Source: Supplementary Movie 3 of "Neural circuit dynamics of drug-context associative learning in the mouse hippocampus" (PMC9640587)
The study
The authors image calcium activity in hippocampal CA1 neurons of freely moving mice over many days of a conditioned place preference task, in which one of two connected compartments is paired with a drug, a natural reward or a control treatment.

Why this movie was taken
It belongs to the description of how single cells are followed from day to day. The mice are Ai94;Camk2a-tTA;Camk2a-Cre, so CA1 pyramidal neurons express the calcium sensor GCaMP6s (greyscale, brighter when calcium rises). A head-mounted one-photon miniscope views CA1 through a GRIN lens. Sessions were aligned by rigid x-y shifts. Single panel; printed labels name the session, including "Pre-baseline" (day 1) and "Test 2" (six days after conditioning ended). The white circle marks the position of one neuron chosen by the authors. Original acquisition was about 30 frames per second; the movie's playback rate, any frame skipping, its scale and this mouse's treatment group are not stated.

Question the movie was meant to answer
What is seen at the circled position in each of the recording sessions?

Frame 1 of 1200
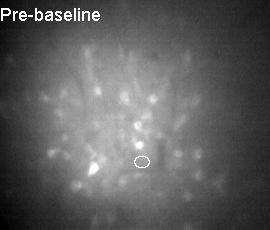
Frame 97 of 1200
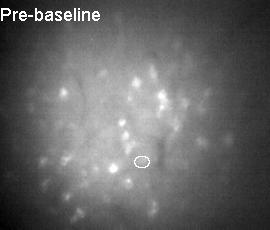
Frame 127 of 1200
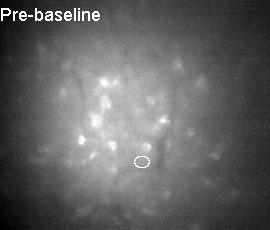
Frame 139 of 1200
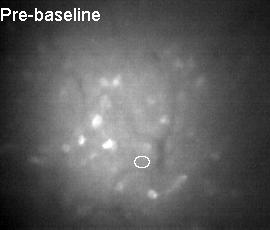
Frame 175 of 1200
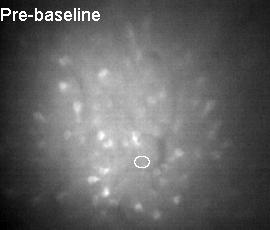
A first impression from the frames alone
A two-step ensemble sequence appears to repeat with the same order and delay within one session. Frames 1 and 240 share several active sites: a soma just above the circle, a diffuse one beyond the vessel's end, two farther out, and dim ones at the field's edge. Frames 35 and 274 share a different set, including two somata across the vessel, a pair on the opposite side of the circle, and one farther up. Both pairs are 239 frames apart, so set A to set B unfolded in about 34 frames both times. The notes describe turnover as replacement and do not report this. The repeat is incomplete: the brightest soma of frame 1 is missing at 240, and the circled neuron fired at about 59 but was silent at the corresponding frame 298. A repeated path or action is one explanation, and an internally generated sequence is another. Sites were matched by eye on sampled frames, and the sampling spacing could have favoured this lag.

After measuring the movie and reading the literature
A partly ordered cell activity pattern recurs once
In one of four recording clips from one mouse, a changing pattern of hippocampal cell activity came back once, about 238 movie frames later, with roughly the same order for its first 30 or so frames; why it came back was not testable here.

The cause cannot be tested from this movie: no position, heading or speed comes with it. The test of fine order that could be run most strictly came out against the finding: 13 sources with one clean onset in each pass show no common order. What follows is therefore about a recurring pattern with coarse order, seen once, in one mouse.

The recurrence itself is real. With steady background and the circle removed, similarity between frames is slightly negative at middle lags and peaks at lag 240; the two reported pairs match and the crossed pairs do not. There are no duplicated frames, drift is at most 0.35 px, and the only jumps are session cuts. A fixed 40-frame match is 0.47 forward, against a shift-control maximum of 0.13; in reverse it is at its control's 95%.

Order is partial. After correcting for slow calcium decay the best lag is 238; shifting each source by up to 10 frames weakens the match (p = 0.001), and reversing time nearly halves it. Of 184 sources, 34 recur, against 23 expected; 21 of these 34 keep the lag within 10 frames. The other 13 do not, including all 9 that rose at frame 33 or later. A whole-clip search is weaker: 0.26, above the control's 95% but below its maximum. So order is supported for roughly the first 30 frames, and the passes then part. The circled cell's later silence adds little.

It is not general in this material: 1 of 4 clips has a within-clip repeat, and 0 of 1 testable other movies. One different stretch of Pre-baseline matches the end of Test 2 in forward order, 1 of 6 session pairs.

My inference, at about 75%, is that the mouse covered the same stretch of the box twice in the same direction. The source paper makes this the default: about 70% of its cells are place cells, maps are stable across days, and synchronous clusters recur and mark box regions. An ensemble returning without finer order, a repeated action, or an internal sequence remain possible.

None of the six main figures or the four supplement figures viewed plots this repeat. The nearest paper opened, PMC6802184, already shows recurring, ordered CA1 states without behavioural data, and validates them with tracking over many laps. Only this single instance is left as new. The observation is partly confirmed and the biology is ordinary.

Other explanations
1. Same ensembles recurring without finer order (about 10%). For: 13-cell null; 13 of 34 off-lag; slow GCaMP6s. Against: +-10-frame jitter lowers the match, p = 0.001, and reversal nearly halves it. 
2. Repeated action, heading or speed state rather than place (about 8%). For: mixed-selective cells exist. Against: few cells are tuned to speed or heading only. Untested in this clip. 
3. Internally generated sequence (about 5%). For: similar pace in both passes. Against: no regular recurrence, no delay or treadmill. Untested; not excluded. 
4. Artefact: duplicates, drift, persistently bright cells, sampling (about 2%). Against: checks.

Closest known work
Nearest, opened in passages: PMC6802184. Same: mouse CA1 miniscope ensembles, analysed without behaviour, show recurring states with stereotyped transitions and ordered sub-clusters; structure lasts across days. Differs: linear track, 4 mice, many laps, validated by tracking; here one repeat in a roaming mouse, no tracking. 
PMC6363393, opened in passages: repeated rat hippocampal sequences recovered without behavioural alignment; electrophysiology, maze and treadmill. 
PMC9640587, source, opened: recurring synchronous clusters linked to position. 
Not opened, search results only: PMC7229120 (trajectory-dependent firing), PMC12588557 (odour-delay sequences). 
Left as new: only this particular instance in this clip; no new kind of result.

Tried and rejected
Duplicates, drift and sampled-still bias: rejected. Maximum over lags >=100: not significant. Clean-onset order test: null, 13 cells. Reverse-order matches as evidence of opposite-direction travel: several beat shift controls, but after deconvolution none clearly beats the forward jitter control, and no reverse jitter control was run; not claimed. Pre-baseline 259 with Baseline 419: forward 0.27, reverse 0.26, no order claimed. Test 2 frame 1 vs 293: similarity 0.62, overlap too short for an order test. Real time: half-decay 18 movie frames, but the frame rate is unstated, so no seconds given. Position and speed alignment: could not be run.

